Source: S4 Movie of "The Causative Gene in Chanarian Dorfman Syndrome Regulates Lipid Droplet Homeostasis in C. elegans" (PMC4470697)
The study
The authors study C37H5.3 (cgi-58), a C. elegans counterpart of human CGI-58, the gene mutated in Chanarin-Dorfman syndrome. In mammals CGI-58 is a lipid droplet protein and a co-activator of the triglyceride lipase ATGL. They examine its role in dauer larvae with and without the energy-sensing kinase AMPK.

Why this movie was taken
It is one of four live recordings, one per genotype (control daf-2, cgi-58 mutant, AMPK mutant, and AMPK; CGI-58 mutant). This one is the daf-2; aak(0); cgi-58 animal, lacking both AMPK catalytic subunits and CGI-58. Larvae were fed the fluorescent fatty acid dye red C1-BODIPY-C12, which labels lipid droplets (shown here in grey: brighter means more dye). They were filmed 32 hours after the shift to 25°C that induces dauer formation, paralysed with levamisole on an agarose pad, by spinning disk confocal with a 63x oil objective. Single panel; the series covers 15 min. No clock or scale bar is visible in the frames supplied, and the frame interval is not stated.

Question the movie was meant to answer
How do lipid droplets behave over time in a living larva of this genotype?

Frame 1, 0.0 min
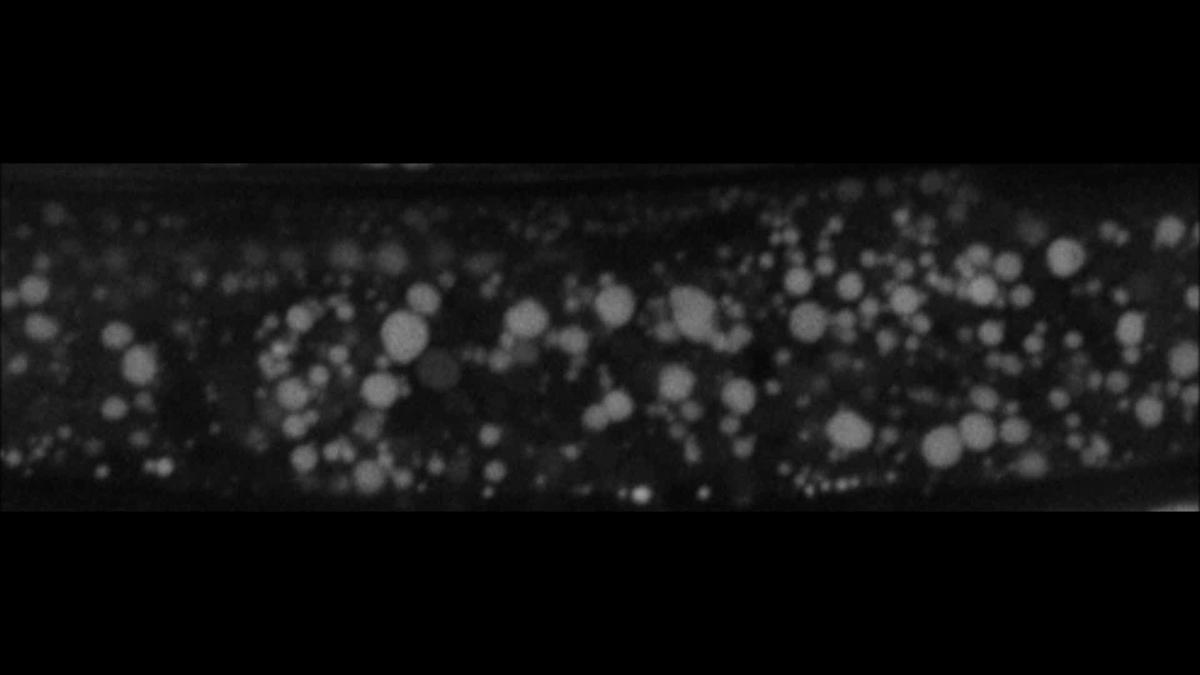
The system is the fat store of a larva entering dauer, a non-feeding stage that must live on what it has packed away. Intestinal and hypodermal cells keep triglyceride in lipid droplets, each an oil core under a phospholipid monolayer. The lipase ATGL-1 works at that surface. Earlier work shows that AMPK restrains ATGL-1 in dauers, and that larvae without AMPK burn through their fat and die early (PMC4476745). CGI-58 co-activates the lipase in mammals, so losing it here might slow lipolysis even without AMPK's brake. That is a guess: of the worm proteins resembling CGI-58, only one, LID-1, proved necessary for fat use in fasting worms outside dauer (PMC4476745). A change in the droplet coat could also affect whether neighbours fuse. The recording can separate shrinkage, growth and merging.

At the start, this double mutant still holds abundant fat: C1-BODIPY-C12 fills many round droplets, so the store has not been exhausted, although gut granules can also take up BODIPY fatty acids (PMC3004847). Droplet sizes are very uneven, with large spheres among crowds of much smaller ones. Most lie in the body interior, probably in intestinal cells, while fine droplets along the edge may be hypodermal. Several droplets touch, and a few large ones look elongated or lobed, which could mean fusion, simple contact or overlap in depth. A large dim sphere beside a bright one may hold less dye or lie out of focus. One frame cannot show whether the large droplets formed by merging.

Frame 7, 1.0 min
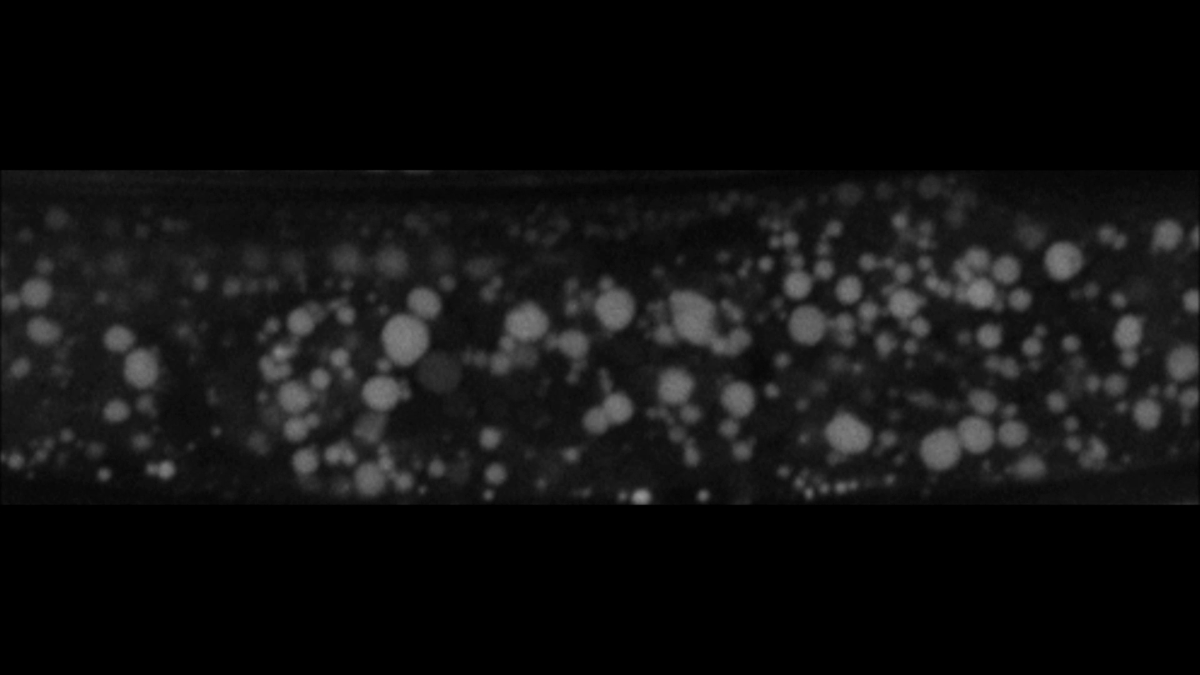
The fat store holds steady over this first minute. The droplets keep their sizes and neighbours, and the small displacement is shared by the whole field, so it is not transport inside cells. No droplet visibly shrinks, grows or disappears, but that says little about lipolysis, which would probably remove too little oil in a minute to see here.

The contacts tell us more. The touching pairs and the row of large droplets near the body edge stay separate, so contact alone is not leading to rapid merging; their monolayers probably still keep the oil cores apart. The elongated and lobed bodies also keep their outlines. They may be tightly pressed or overlapping droplets, but they could also be droplets that fused earlier and have not rounded up, because a crowded surface can resist the pull toward a sphere. Their shape alone does not decide. Slow oil transfer between neighbours remains possible, and would need longer to show as one droplet shrinking while another grows.

The preparation changes in steps about a minute apart in this record, so anything faster than a minute will appear as a single jump.

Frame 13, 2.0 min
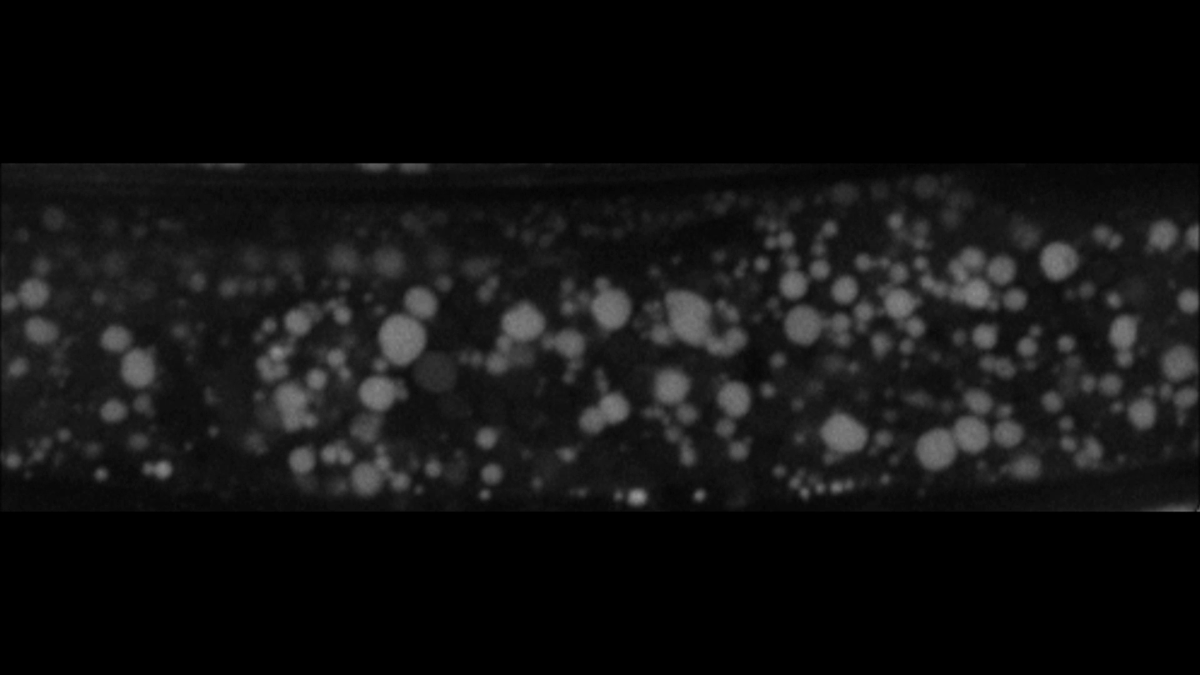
Two neighbouring droplets in the crowded cluster, probably inside one intestinal cell, coalesce. At 1.0 min they are distinct, with a clear dark gap between them. By 2.0 min the gap has filled to the brightness of the droplets themselves, and the pair together is about a fifth shorter because the lower partner has been drawn up into the upper one. The rest of the body keeps its arrangement and focus, so drift or tilt does not explain this. Rupture of the two monolayers and joining of the oil cores fits best, since both the bridging of the gap and the shortening follow from it. One droplet sliding across the other in depth is possible but less likely. A much smaller third droplet, which touched the lower partner from the start, remains as a lobe on the side of the new body.

The step falls within a single minute, which suits sudden joining better than slow lipid transfer. The body is still pear-shaped; if it goes on shortening, that will confirm fusion. Whether the missing CGI-58 makes the droplet surface easier to breach is only a guess from this animal.

Other touching pairs, including the row of large droplets, remain separate, so contact alone is still insufficient. No general loss of fat is visible.

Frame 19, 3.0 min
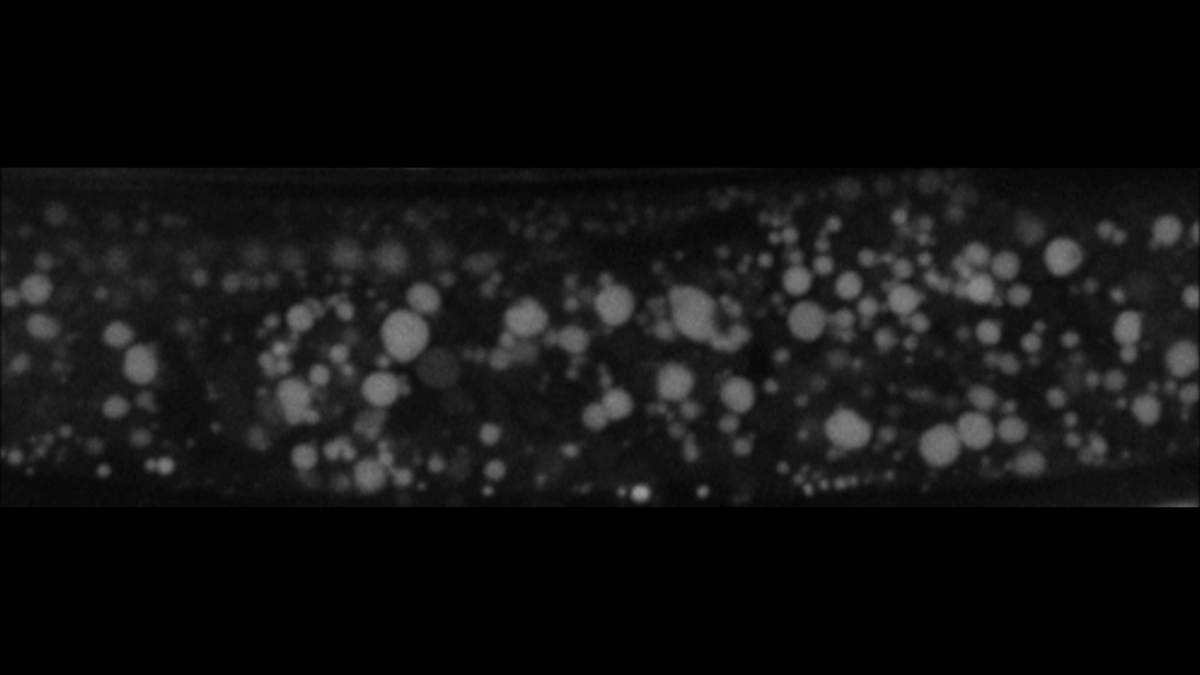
The body formed in the crowded cluster goes on rounding, which supports fusion. Between 2.0 and 3.0 min it becomes slightly shorter and broader, its lower end blunts, and no dark line reappears between the former partners. Two droplets merely lying across each other would have no reason to keep shortening. The lobe still on its side is the small third droplet, which has stayed separate.

The rounding is slow. Free oil droplets of this size would be expected to relax far faster than a minute, so something is probably resisting: merging leaves more phospholipid and coat protein than the smaller combined surface needs, which could lower surface tension, and packed neighbours could hold the shape.

Elsewhere no new merger is visible. The large oval droplet stays oval, with the small droplets curving from its side still recognisable as lobes, and the angular droplet nearer the body edge keeps its shape. Packing, overlap in depth or an earlier, unfinished merger could each explain these outlines.

The larva shifts slightly as a whole, and a few small droplets fade or sharpen as their depth in the focal plane changes, so they do not show lipolysis or new fat. Without AMPK or CGI-58, most touching droplets still remain separate on this timescale.

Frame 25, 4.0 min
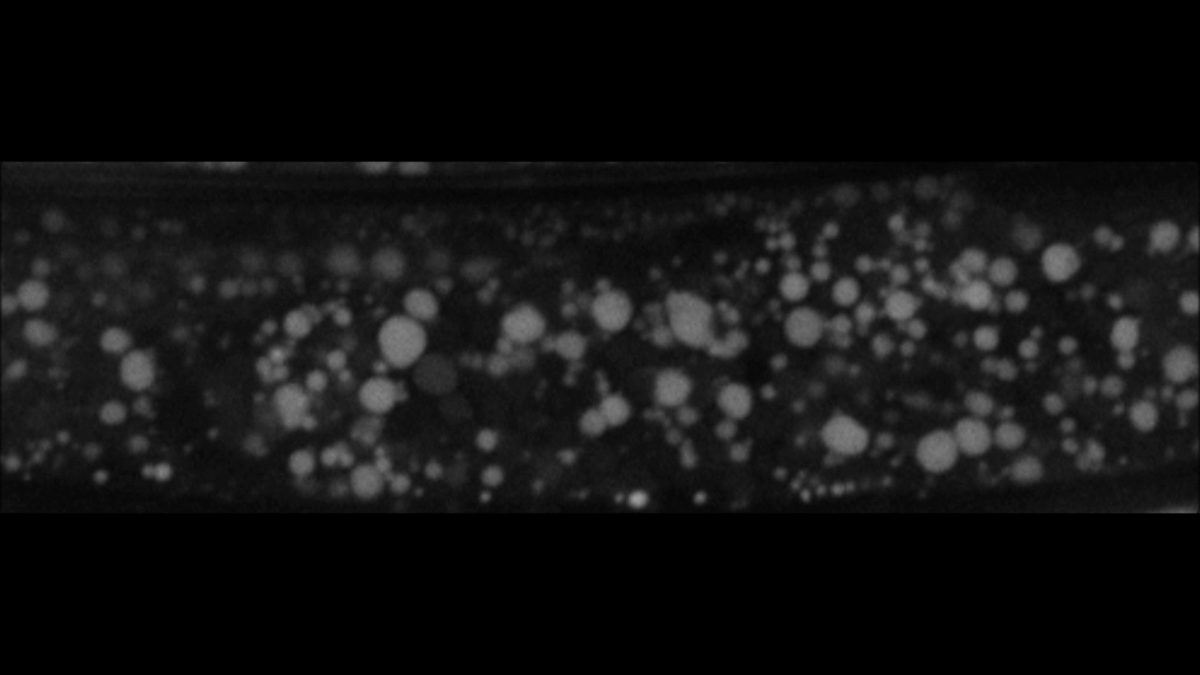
The fused body in the crowded cluster continues to relax, a little shorter and broader again by 4.0 min, with its small separate neighbour still at its side. Two minutes after joining, most of the shape change is done, yet the body has crept rather than snapped toward a sphere.

The rest of the store holds steady, and no other droplet fuses, shrinks or disappears over this minute. The large oval droplet keeps its angular corner and the small droplets curving from its side, while the nearby touching pair keeps its waist. The pair's members stay distinct and of constant size, so intact monolayers probably still separate them; the oval shape is harder to read, since a merged droplet can evidently stay out of round for minutes.

The dim sphere stays faint beside its bright neighbour. Its fairly crisp outline suggests it really holds less dye, rather than lying out of focus, though it may not be a lipid droplet at all. If it is one, the lasting contrast argues against rapid exchange of labelled lipid between the two.

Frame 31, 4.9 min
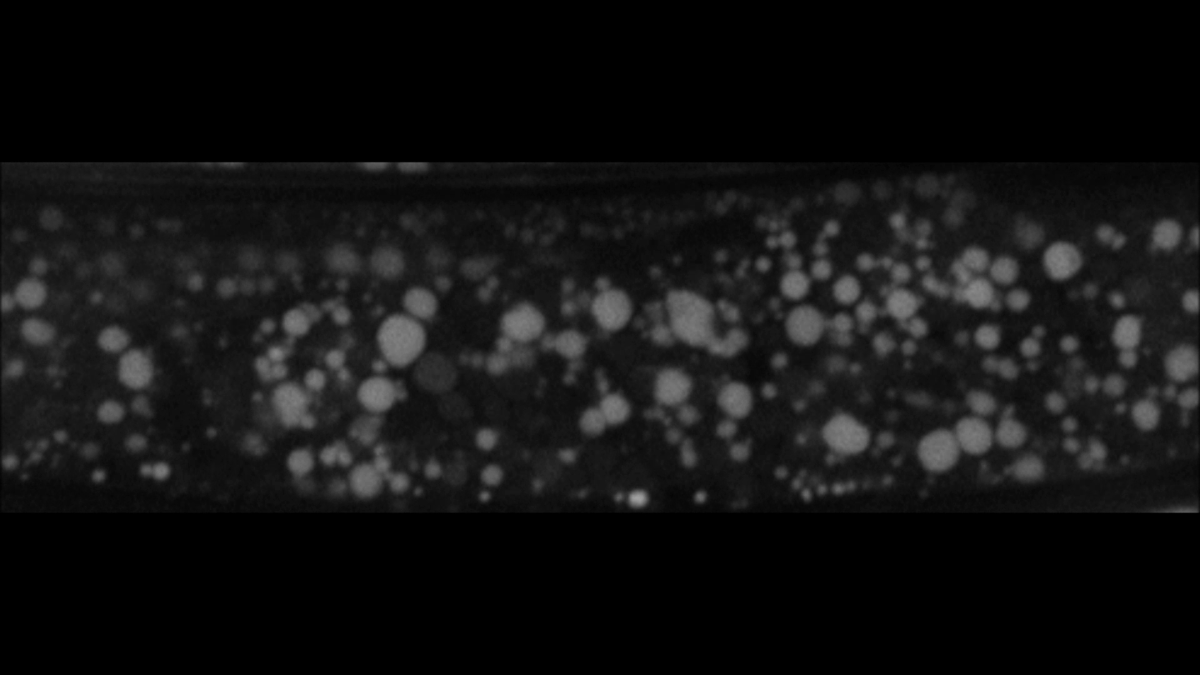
The third droplet in the row near the body edge takes in a small neighbour. At 4.0 min a small droplet sits just off its surface, with a dark gap between them. By 4.9 min the gap is gone, the larger droplet is rounder and covers about a tenth more area, and only a thin stub marks where the neighbour lay. The surrounding droplets keep their shape and focus, so a small merger is the best reading; the stub may be a second tiny droplet left behind.

Other contacts hold. Toward one end of the field, an elongated droplet keeps a smaller one pressed against its pole, with the neck between them neither widening nor closing. Their relative sizes also stay the same, so two intact monolayers probably still separate them, and there is no sign that oil is passing from the small droplet to the large one on this timescale.

Fusion therefore takes small partners as well as large ones, but it picks out only a few contacts. The slight spreading of the field is equal along and across the body, as a change of picture scale would be, so it reports neither muscle movement nor transport in the cells.

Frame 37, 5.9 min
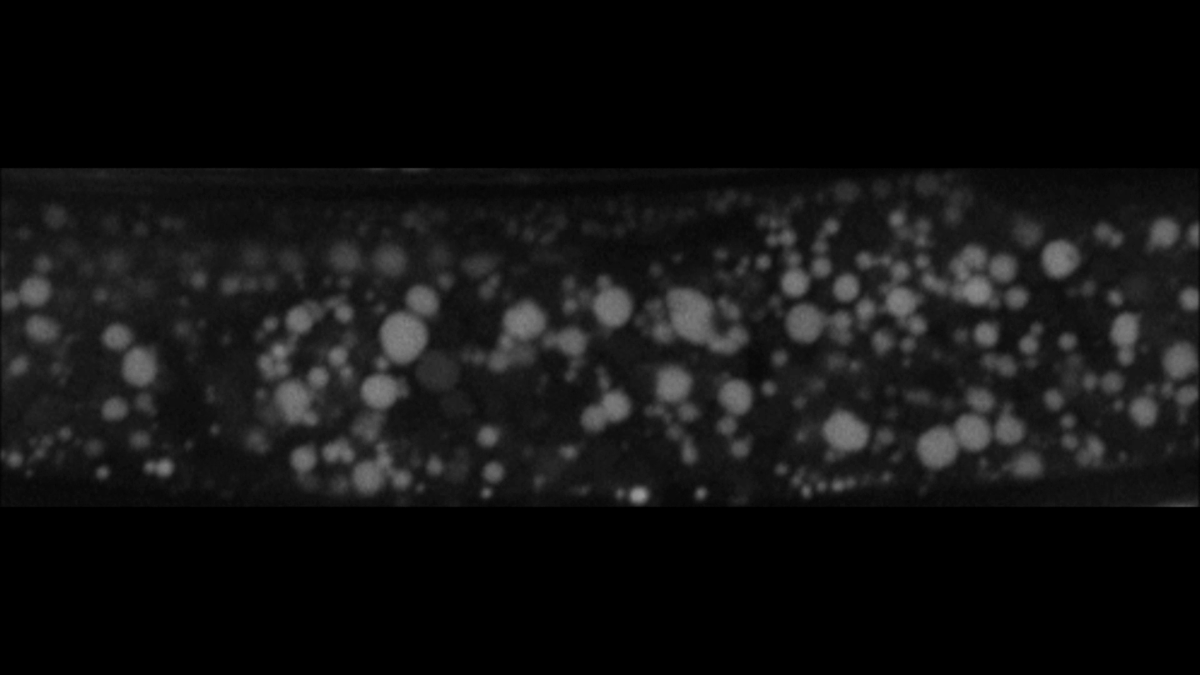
The fat store stays unchanged over this minute: no droplet visibly merges, shrinks or disappears. In a sparsely filled part of the body, three small droplets stay packed together as separate bodies, and a bright unequal pair near the body edge keeps its neck. Small droplets should round up fastest once their oil cores join, so their monolayers are probably still intact. The smaller member of the pair also keeps its relative size, giving no sign of oil passing to its partner.

The third droplet of the row, which took in a small neighbour by 4.9 min, keeps its enlarged outline and its stub. The gain therefore lasts, as expected after a merger and not after a momentary change of focus. The fused body in the crowded cluster barely changes now, so its fast phase of rounding is over.

Droplets across the body keep their positions relative to one another, so they are not being moved individually within their cells. Quiet minutes like this one show that merging is occasional, not a continuous breakdown of the store.

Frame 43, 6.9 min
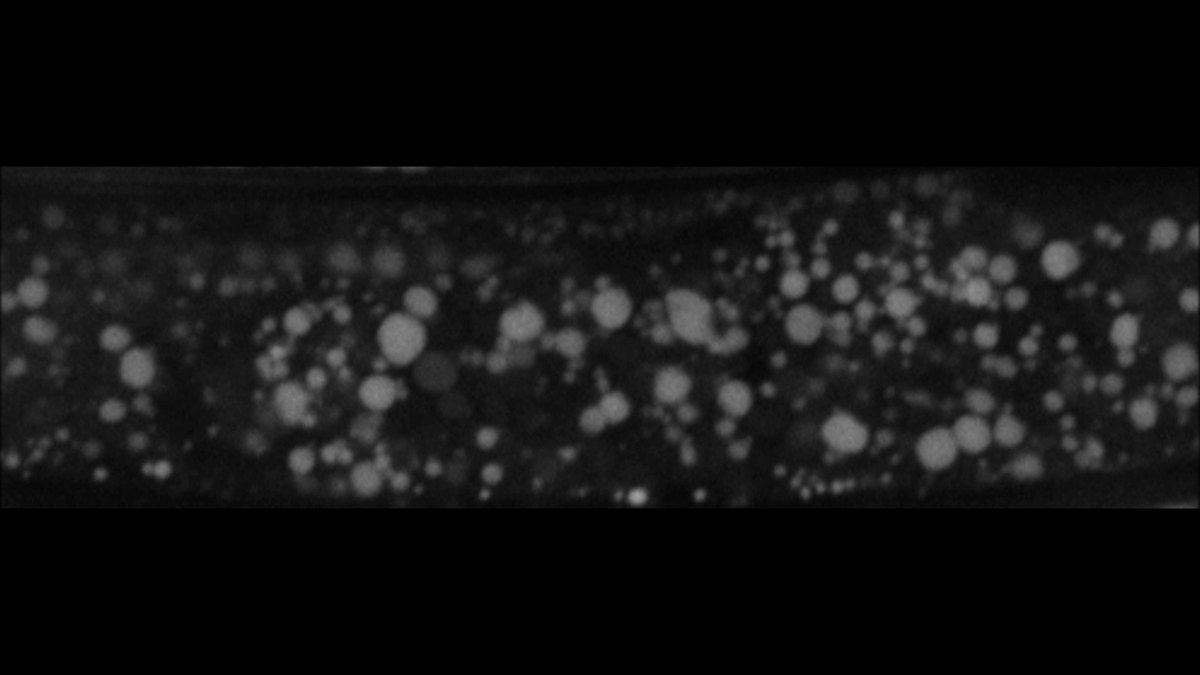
One small droplet is lost from view. It sits near the angular droplet by the body edge, keeps a constant brightness through 5.9 min, and by 6.9 min is gone, leaving only a diffuse glow from something deeper. Its neighbours keep their focus, so it most likely merged with a droplet out of the plane or moved there itself. Lipolysis is a poor explanation, because it should fade a droplet gradually and not all at once.

In the crowded cluster, a small droplet wedged between two much larger ones keeps its size and outline. If oil were passing quickly between touching droplets, through a pore or by diffusion, this one should empty first, because its stronger curvature puts its oil under higher pressure. Its persistence suggests that any such transfer is too slow to see within a minute.

The fused body nearby stays whole five minutes after it formed and is still not quite a sphere, with its small separate partner at its side. No large droplet visibly merges or shrinks.

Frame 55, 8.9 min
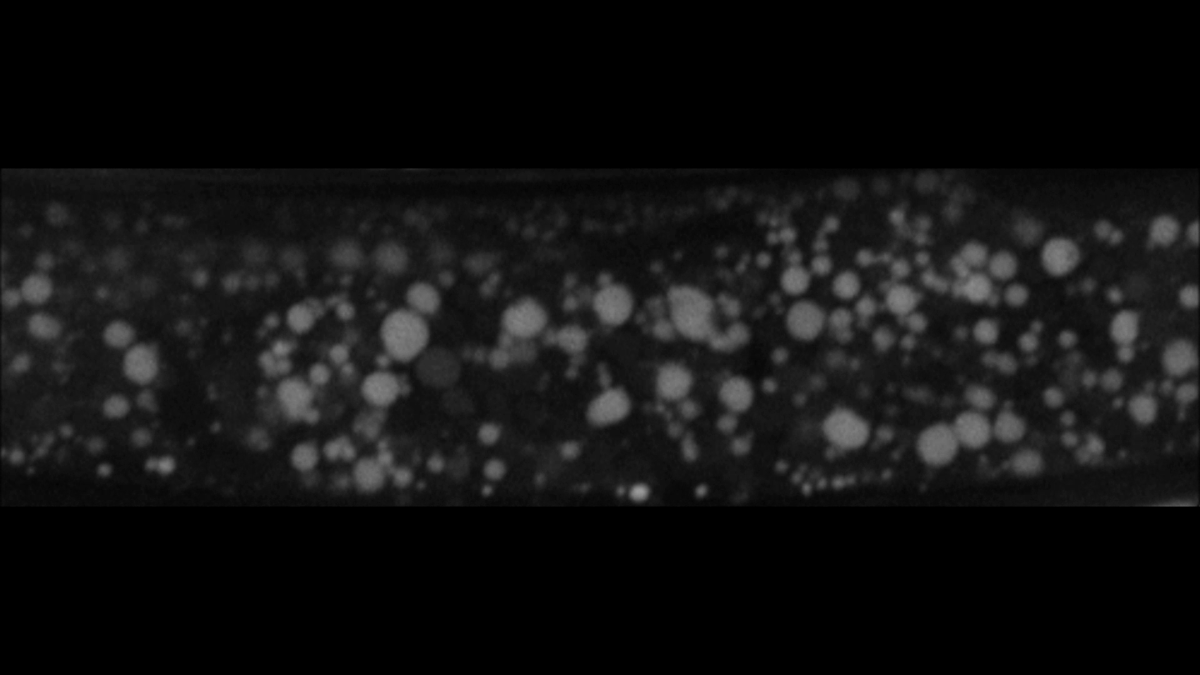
Two touching droplets in mid-body have fused, the clearest merger so far. This is probably the pair noted earlier for keeping its waist. The two remain distinct at 7.9 min, but by 8.9 min a single smooth, evenly bright oval, almost a fifth shorter than the pair, has replaced them. Their neighbours keep their arrangement and focus, so tilt or one droplet sliding over the other is less likely. After minutes of stable contact, the monolayers probably ruptured and the oil cores joined within that minute, too abruptly for slow lipid transfer. The oil is pooled, not burned, and less surface is left for lipases.

The product is not yet round, so it may still be relaxing or be held by surrounding material, as in the crowded cluster.

In the same minute two tiny droplets vanish, each from a narrow space between larger ones: one in the crowded cluster, and one bridging a large round droplet and its small neighbours. They may have been absorbed by the droplets they touched, although a slip out of focus cannot be excluded for bodies so small.

Most other touching pairs stay separate, so fusion is occasional; this animal alone cannot tie it to losing CGI-58.

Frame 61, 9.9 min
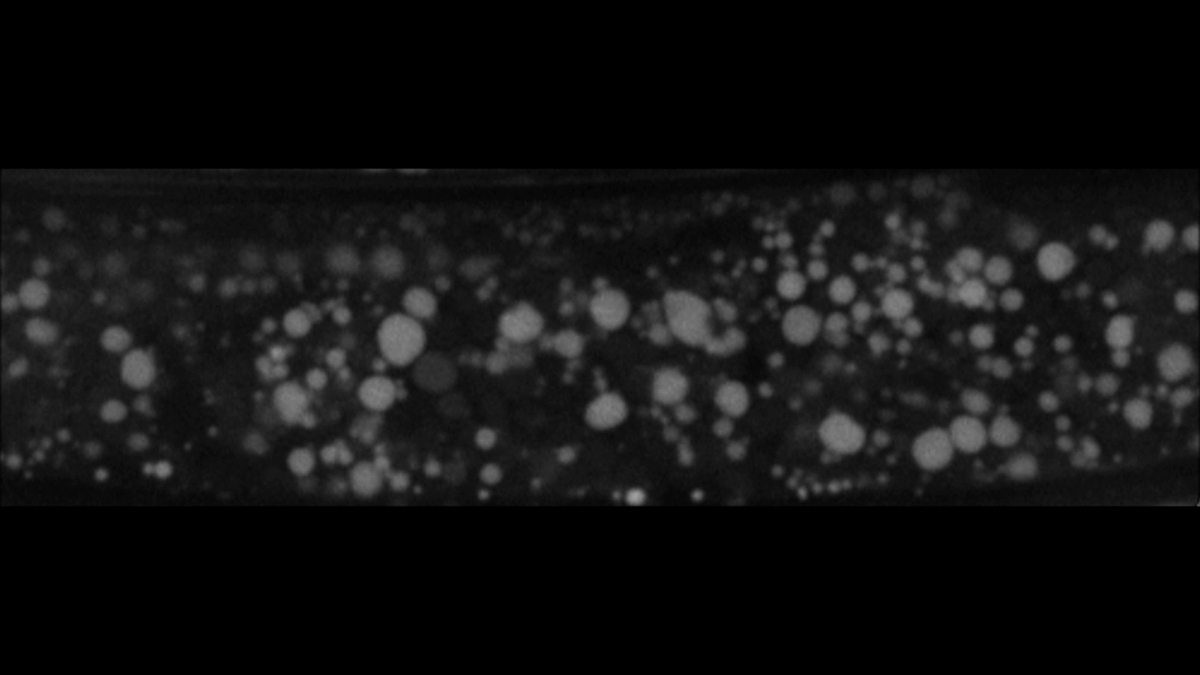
The newly merged droplet in mid-body is relaxing toward a sphere, which strengthens the case for fusion. It is a slanted oval at 8.9 min, about 1.4 times as long as wide, and by 9.9 min the ratio has fallen to about 1.2, with no sign of its two former parts separating. Droplets around it keep their arrangement, so sliding or tilt is a weaker explanation.

The joining was abrupt, but the rounding takes more than a minute, far slower than free oil of this size should need. Something is probably resisting it. Merging leaves more phospholipid and coat protein than the smaller combined surface needs, which would lower surface tension until the excess is shed; surrounding cytoplasm or neighbours could also hold the shape.

In the dense crowd of small droplets, a bright droplet loses the tiny lobe on its side between the two images and is left smoothly round. The lobe kept a steady brightness before that, so it was probably a small droplet absorbed at once and not slowly drained.

The large oval droplet keeps its curved chain of small neighbours, and the row near the body edge stays separate. Overall fat looks unchanged, so the store is being repackaged locally rather than visibly consumed.

